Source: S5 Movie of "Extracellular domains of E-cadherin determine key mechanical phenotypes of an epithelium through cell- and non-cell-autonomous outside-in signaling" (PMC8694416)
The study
The authors swap some of the five extracellular (EC) domains of E-cadherin (type I) for those of cadherin-7 (type II), express each chimera in S180 cells, which have no cadherins of their own, and test cell-cell adhesion, cell mechanics and migration.

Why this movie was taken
It shows the tagged cadherins in living cells in culture. Green is cadherin-eGFP (tag at the C-terminus); nothing else is labelled. Five panels: (a) wild-type E-cadherin, (b) 77EEE, (c) 777EE, (d) EE7EE, (e) 7777E. Names read from EC1, the outermost domain, to EC5 (7 = cadherin-7, E = E-cadherin); in the cartoons red is cadherin-7 and blue is E-cadherin. The transmembrane and cytoplasmic parts are always E-cadherin. Time-lapse confocal microscopy, one image every 20 s for 6 min according to the caption; no clock is printed, and the file has more frames than this implies. Scale bar 10 µm, printed in panel d; whether it also applies to e is not stated.

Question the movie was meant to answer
Where is each cadherin in the cells, and how do the cells and their contacts look and behave over time with each version?

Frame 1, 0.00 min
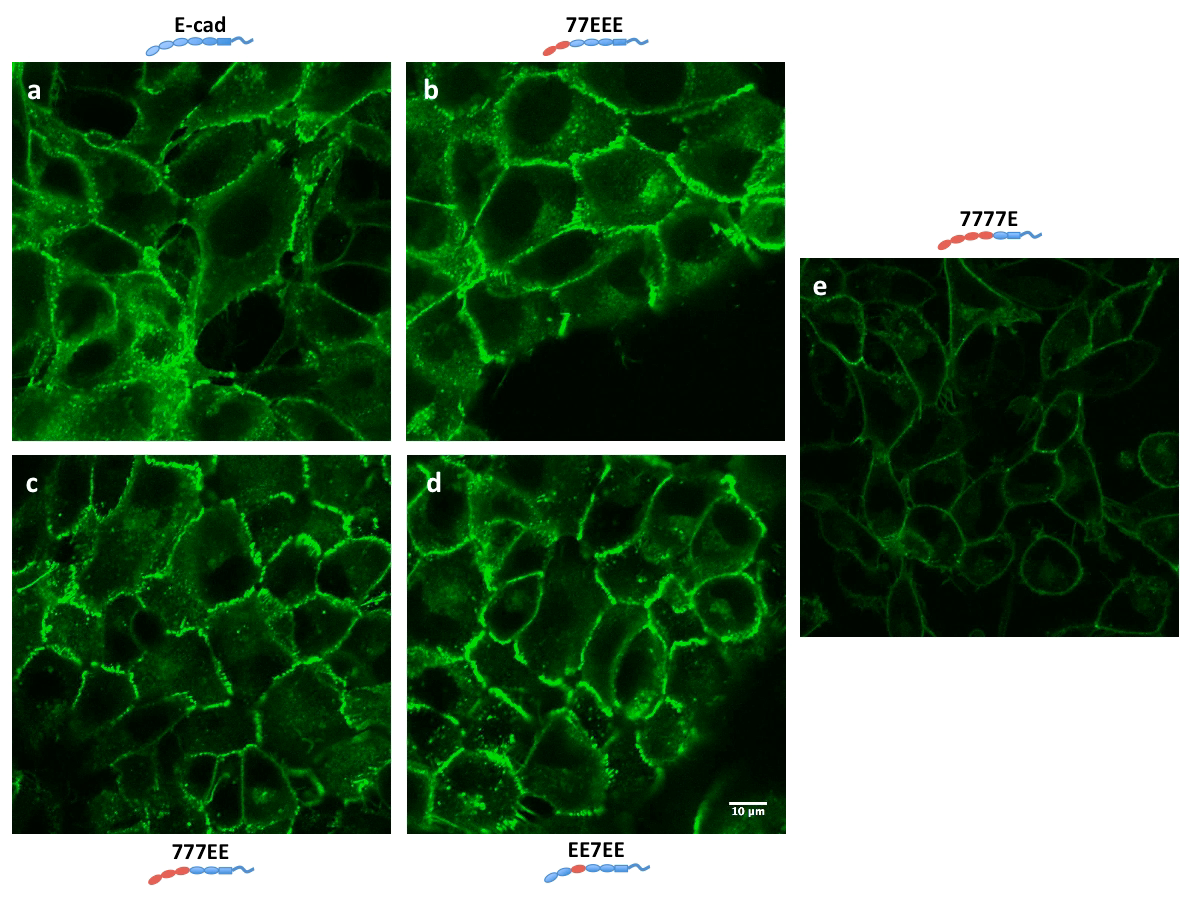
These S180 cells make no cadherins of their own, so any cadherin-based contact here must be built by the tagged protein. Cadherins on facing membranes bind mainly through EC1, while sideways (cis) contacts between ectodomains support clustering: mutating the E-cadherin cis interface weakens adhesion and reduces clusters at contacts [PMC7505656]. Inside the cell, the E-cadherin tail binds catenins that link it to actin. All five versions share that tail, so the movie asks how the outer domains alone change cadherin placement and contact behaviour.

Wild-type E-cadherin already lines the cell-cell borders, as fine beads and some thicker stretches. Its many cytoplasmic puncta are probably vesicles in transit, and gaps remain between some cells; a small round cadherin-bearing body sits in the opening beside the large central cell. Cells with 77EEE, 777EE and EE7EE gather cadherin into thicker, often serrated junctions. The jagged edges suggest clusters pulled by actin bundles, though actin is unlabelled. At the 77EEE group's open margin, cadherin builds no thick line along the free membrane, and a few faint spikes reach beyond it.

7777E instead forms a thin, fairly even outline, as strong around an isolated rounded cell as along many contacts, with fine splayed processes where some cells meet. It therefore reaches the surface but clusters little, perhaps because its bonds are weaker or its lateral packing differs. Its dimness could also reflect lower expression or different imaging settings.

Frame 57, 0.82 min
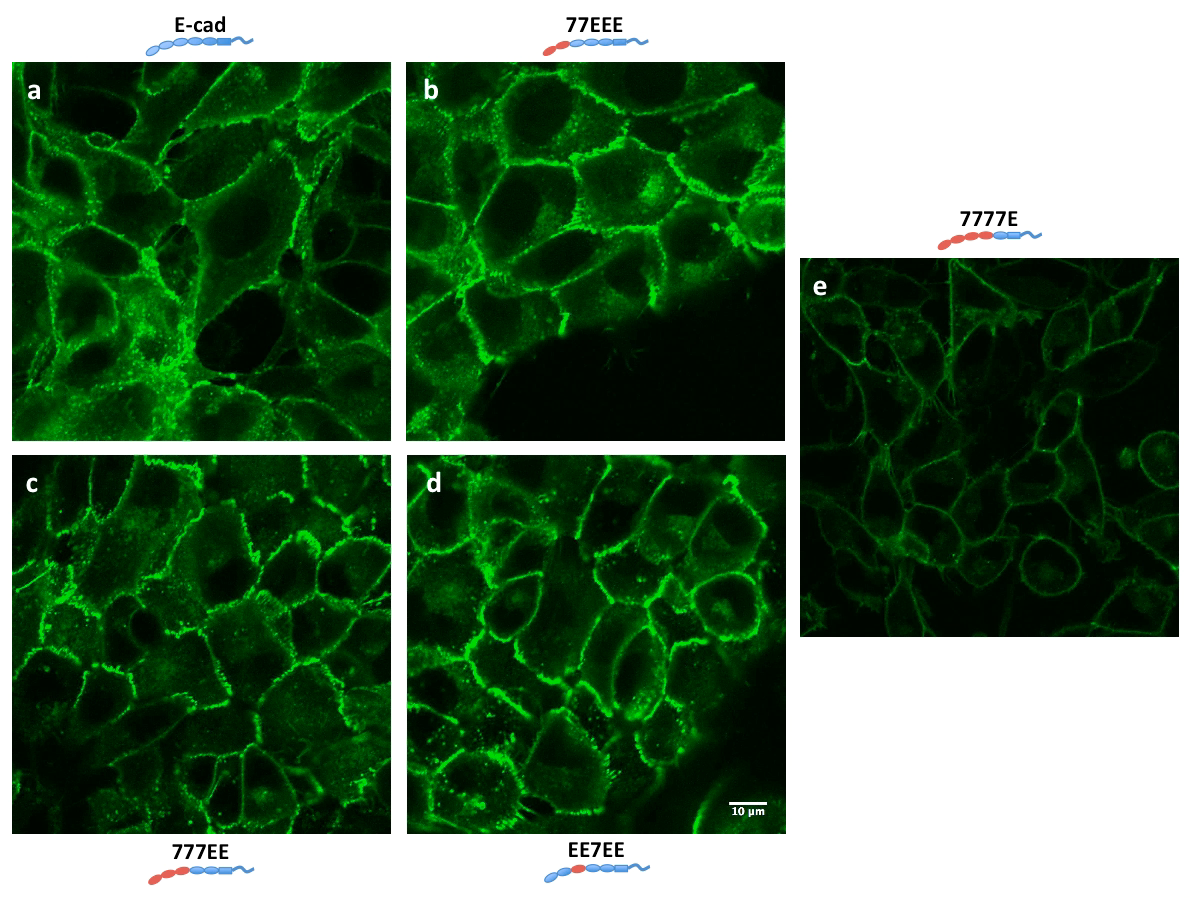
Wild-type E-cadherin contacts hold while membrane beside them moves. Next to the large central cell, the cadherin-rich border keeps its width and strength, but the small round body in the opening at its end drops out of view, leaving the opening a smoother oval, wider by roughly a third. The body may be a bleb that has pulled back, or a vesicle that has left the focal plane. Cytoplasmic puncta persist, but they cannot be followed individually well enough to show where they are going.

77EEE cells reorganise one contact. Beside a rounded cell near the free margin, a serrated cadherin patch draws together, and the arm extending from it condenses toward a compact spot, as if clusters were being pulled inward. Elsewhere 77EEE, 777EE and EE7EE cells keep nearly the same thick, toothed junctions, so most of these clusters outlast the interval. That fits anchoring to actin through the shared tail, though a steady outline could still hide molecular turnover. Fine spikes beyond the 77EEE margin vanish and re-form.

7777E cells keep their thin outlines, but the splayed processes between neighbours draw into a narrower tip. Their membranes are therefore mobile even though cadherin gathers into no thick junctions, and rounded cells stay round.

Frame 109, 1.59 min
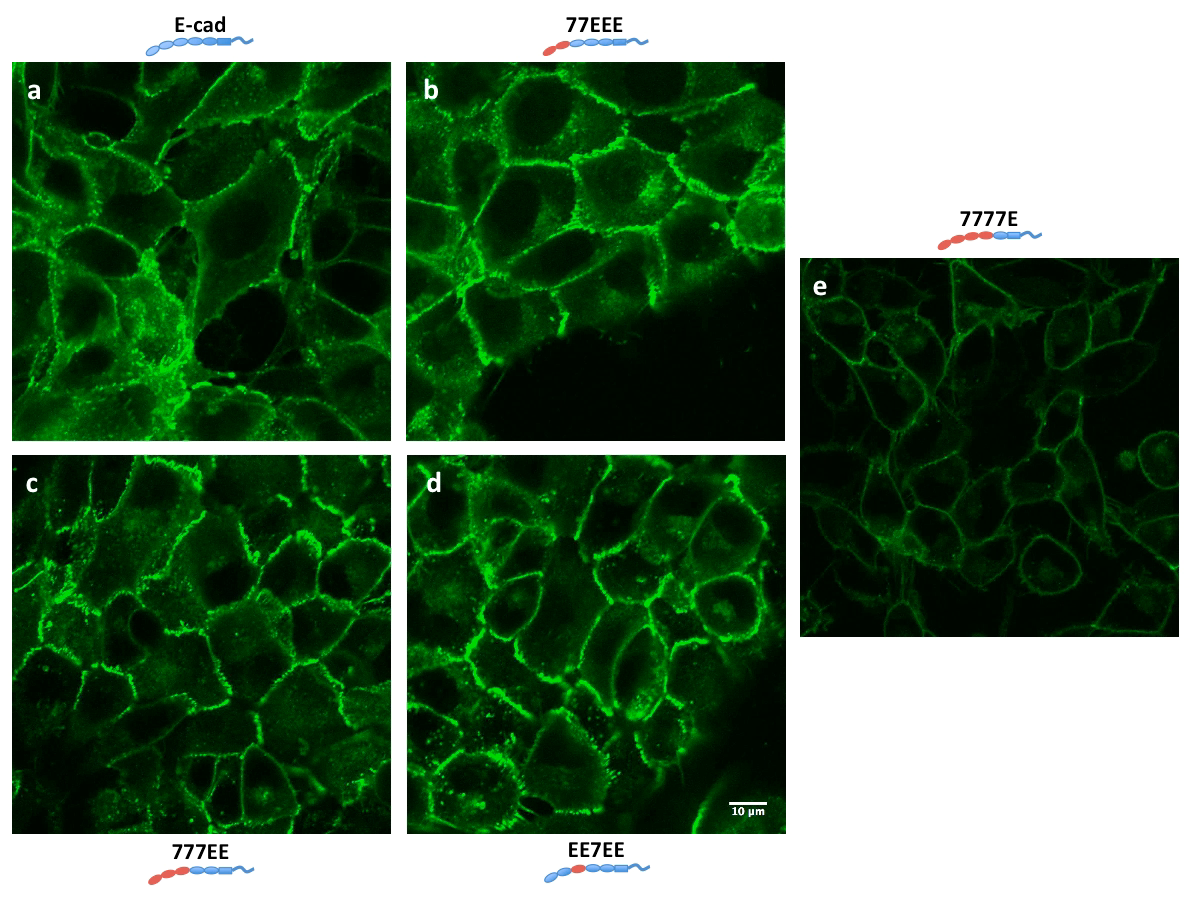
The 7777E cells start to let go of one another. A tapered contact between two neighbours opens: the upper cell's edge draws back to a point, and only fine fibres still join it to the cell it faced. A spindle-shaped cell withdraws its tip by about 4 µm (if the scale bar applies to this panel), leaving fibres behind, and the tail of a wedge-shaped cell begins to shorten. Cortical contraction probably pulls on weakly held membrane, and no thick cadherin clusters form where it gives way. Weak anchoring could permit this, but motion alone does not measure adhesion.

The wild-type E-cadherin cells keep the border beside the large central cell with no clear change in width or strength. The round body is back in the opening at its end, so its absence was brief, as expected of a bleb that re-forms or a vesicle moving through the focal plane.

77EEE cells condense the arm of the patch beside the rounded cell into an isolated spot inside the neighbouring cell, and the rest begins to line the contact. Other 77EEE, 777EE and EE7EE junctions and neighbours persist, so stable junctions coexist with local remodelling.

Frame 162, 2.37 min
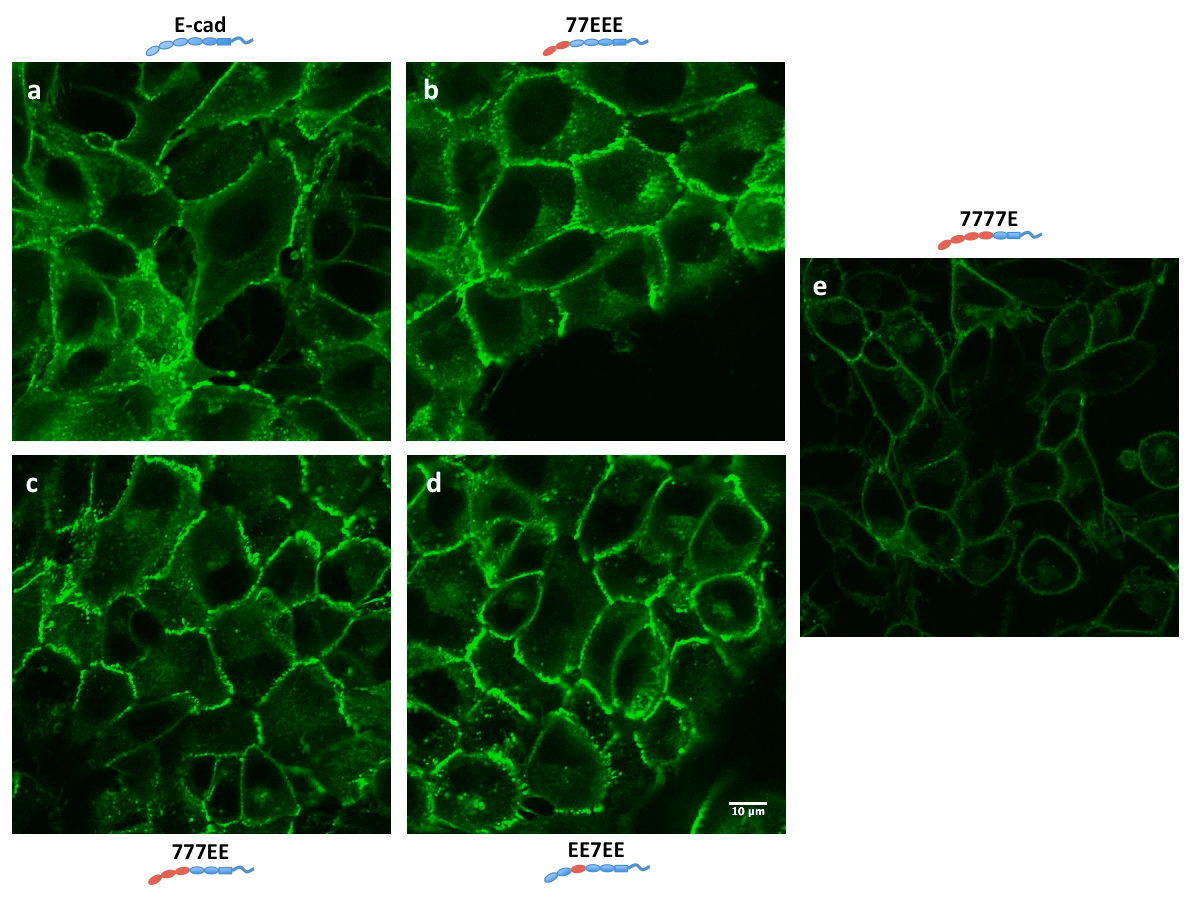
The 7777E cells continue to withdraw from their neighbours. The spindle-shaped cell pulls its tip back by a further 6 µm or so (if the scale bar applies), until its end is a smooth dome; long fibres mark where it lay and still stretch toward the cells it left. The wedge-shaped cell also draws in its tail, thickening at its corner and keeping only strands to its neighbours. Such fibres are typical of membrane that retracts faster than its last attachments break, so a few points must hold, but cadherin does not thicken at them.

Wild-type E-cadherin cells keep their layout. Beside the large central cell the cadherin-rich band persists, and the round body in the opening shows a clearer ring-like rim, as a membrane bleb or vesicle cut in cross-section would; one focal plane cannot decide. Two beaded membranes still outline a narrow slit, so cadherin clusters remain on both sides where the cells are not tightly apposed.

77EEE, 777EE and EE7EE cells keep their main junctions. In 77EEE, cadherin beside the rounded cell spreads into a narrower line along the contact. In EE7EE, a contact at the sheet edge shows a longer cadherin line, although a focus shift could reveal it. Durable contacts therefore have restless edges.

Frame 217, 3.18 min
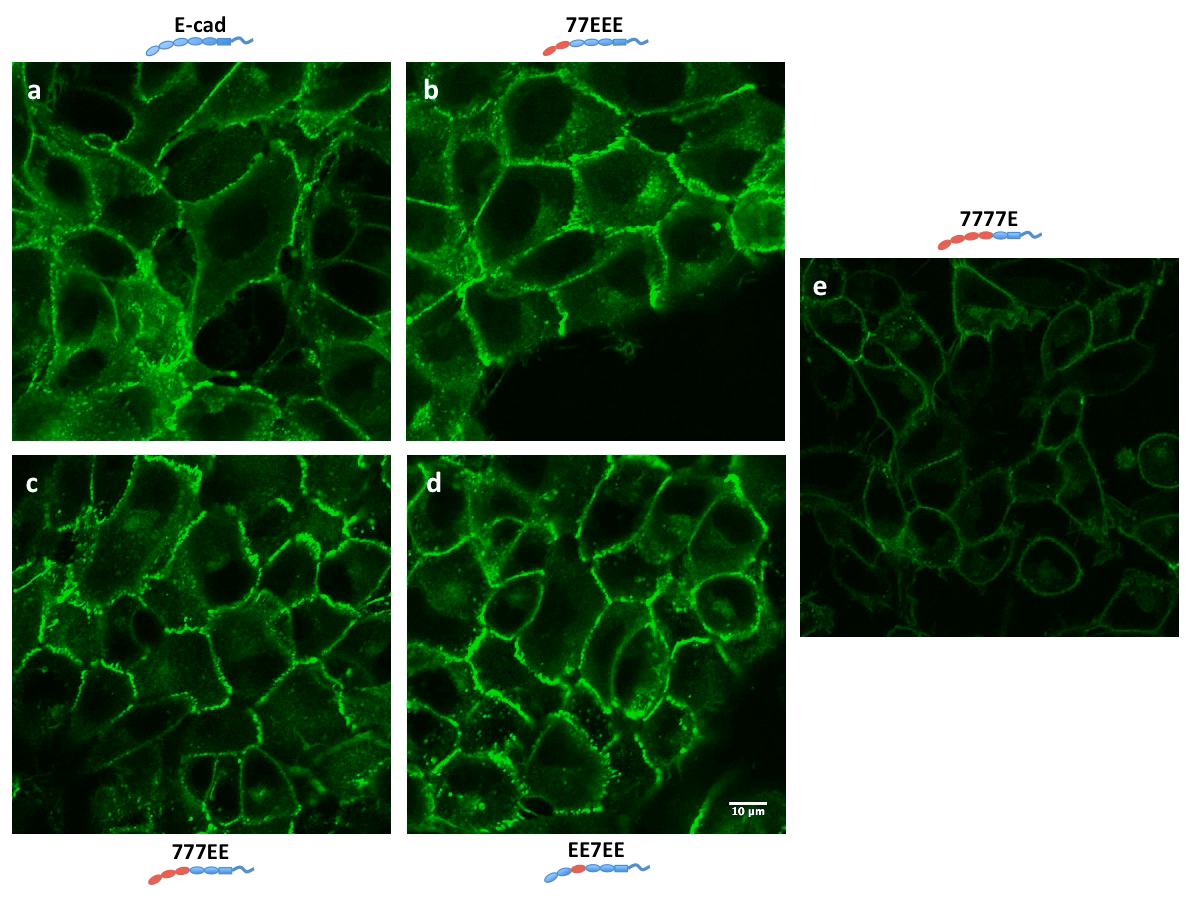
The 77EEE cells build their most extensive fringe of spikes and curled membrane beyond the open margin, adding to the faint spikes that have come and gone there from the start. These are probably actin-driven filopodia or ruffles probing free space, seen only where they cross the focal plane. Their weak cadherin signal contrasts with the thick junctions behind them, supporting enrichment at contacts rather than exclusion from free membrane. Beside the rounded cell, the remodelled contact is now a continuous line.

The 7777E spindle cell stops retracting, and its fibres remain. The wedge-shaped cell keeps drawing back, so its link to neighbours thins to strands. Their outlines still build no thick junction.

The wild-type E-cadherin cells keep the round body in the opening beside the large central cell: it stays distinct, then becomes smaller and dimmer, without disappearing. A bleb partly retracting is a reasonable guess, but the body could also be leaving the focal plane. The opening does not narrow, and the cadherin band above it remains.

777EE and EE7EE cells keep their main junctions. An EE7EE cell's toothed fringe changes shape, so durable contacts have mobile edges.

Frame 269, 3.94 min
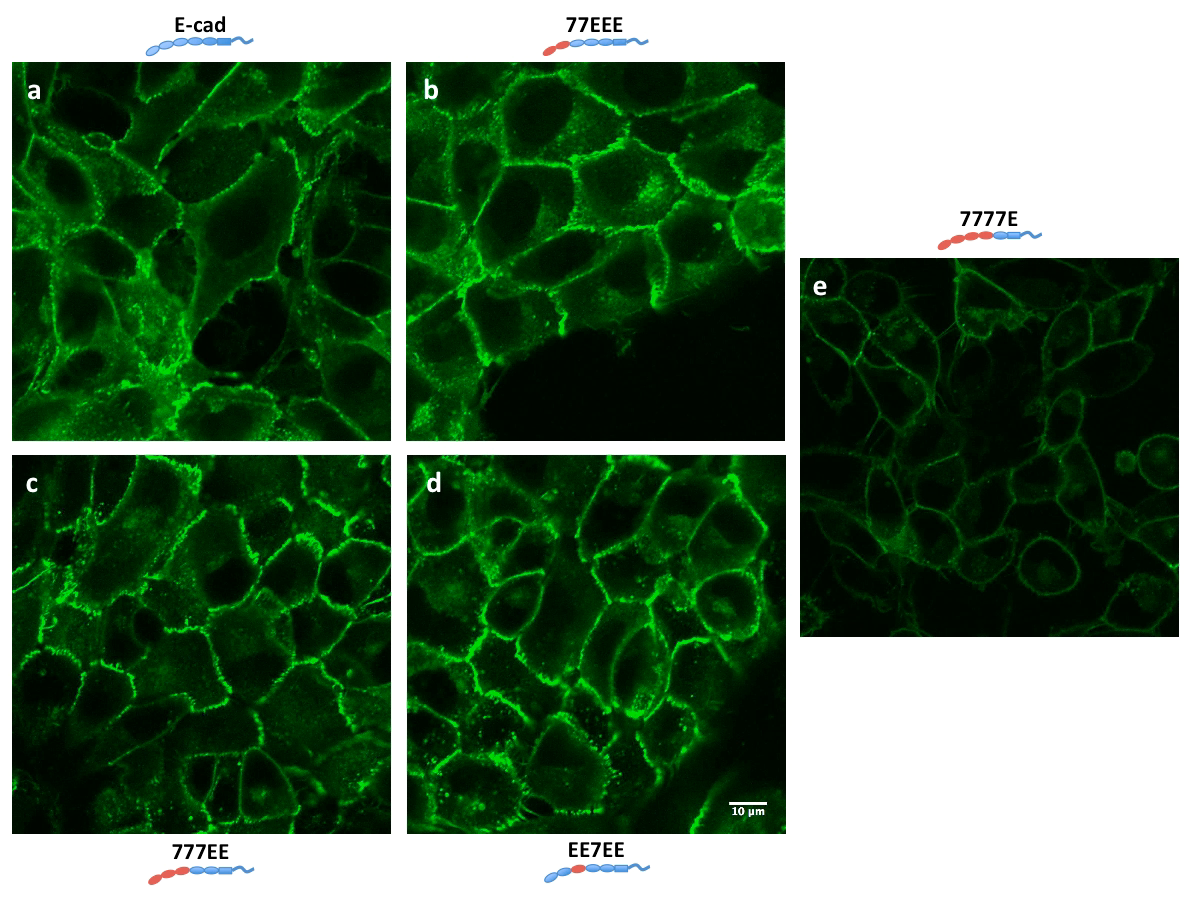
The 7777E cells now show clear gaps where neighbours had met. The wedge-shaped cell is joined to the cell beside it mainly by fine strands, and at the formerly tapered contact the upper cell is held by a thin fibre while the cell below rounds off. Another cell draws its ruffled edge into a smooth dome. Cortical tension pulling in loosely held membrane could explain all of these, though a change of focal height could contribute. Cadherin stays in thin outlines throughout.

The wild-type E-cadherin cells keep the round body in the opening beside the large central cell, again more distinct than when it dimmed; a single bleb or vesicle shifting through the focal plane would do this. The opening widens by about a fifth and the band above it weakens slightly, so the membranes may be peeling apart there. A separate cadherin-rich body appears beside a thick contact among the crowded cells and brightens; it could be an endosome or a membrane fold.

The 77EEE cells carry fewer spikes beyond their margin, but they do not lose them, and a long filament extends elsewhere along it. Their thick junctions, like those of 777EE and EE7EE, persist, so edge activity does not dismantle these contacts.

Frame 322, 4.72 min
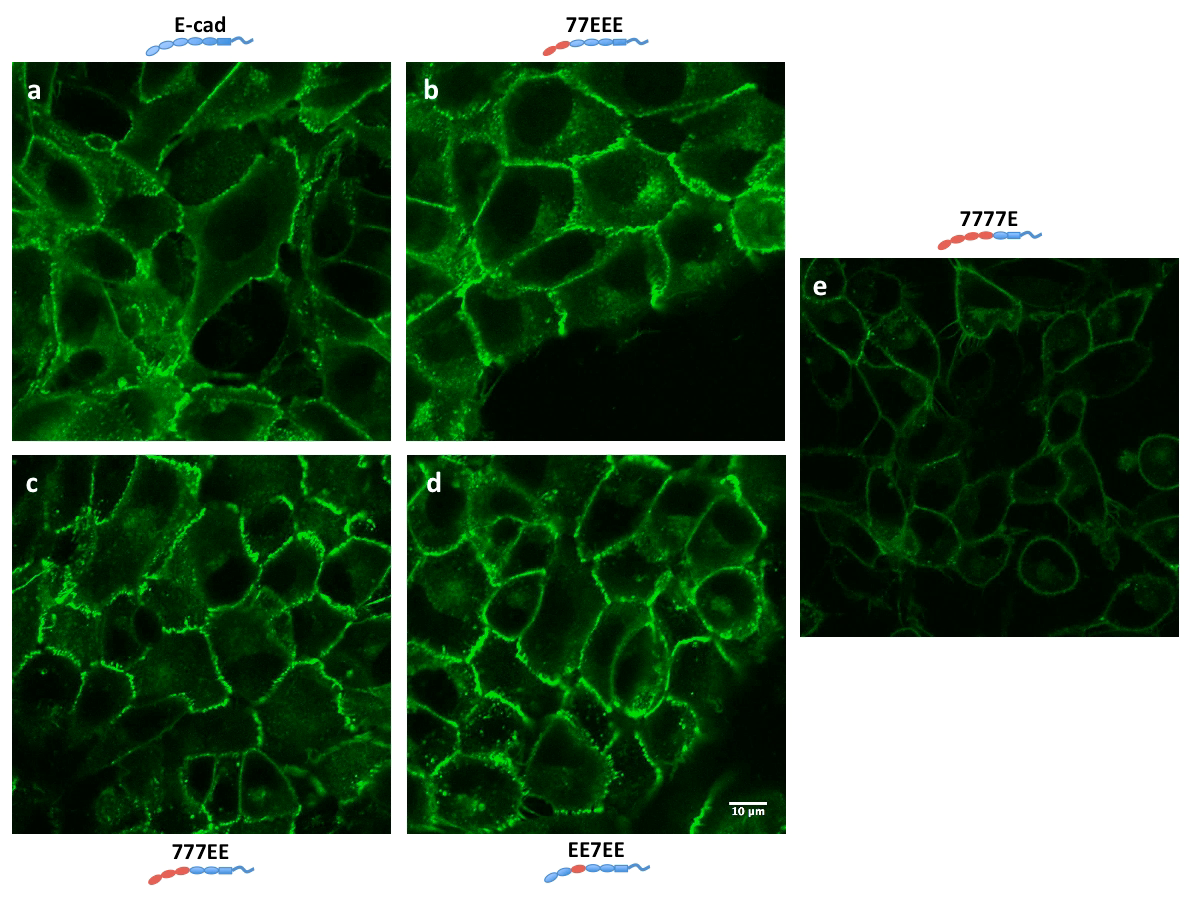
The wild-type E-cadherin cells lose the round body from the opening beside the large central cell. It is bright at first and fades to a faint remnant within about half a minute, after being present for nearly all of the movie so far. A bleb retracting or a vesicle leaving the focal plane would both fit. The beaded band above it persists. Among the crowded cells, a cadherin-lined border lengthens diagonally until it reaches the toothed, radiating fringe, which shrinks meanwhile. One cell edge may be sliding over its neighbour and building contact, although a slow focus change could expose a border already there. The cadherin-rich body near the thick contact stays bright.

The 77EEE cells almost close the small gap beside the rounded cell, so cadherin now lines that contact nearly without a break. This looks like a contact zipping up, as facing cadherins bind and bring the membranes together. Spikes at the open margin are sparser and straighter.

The 7777E cells keep their separations and the fine processes that bridge them, and a small round body beside a rounded cell dims. 777EE and EE7EE cells keep their thick junctions and neighbours, so their contact architecture still outlasts the fluctuations of their edges.

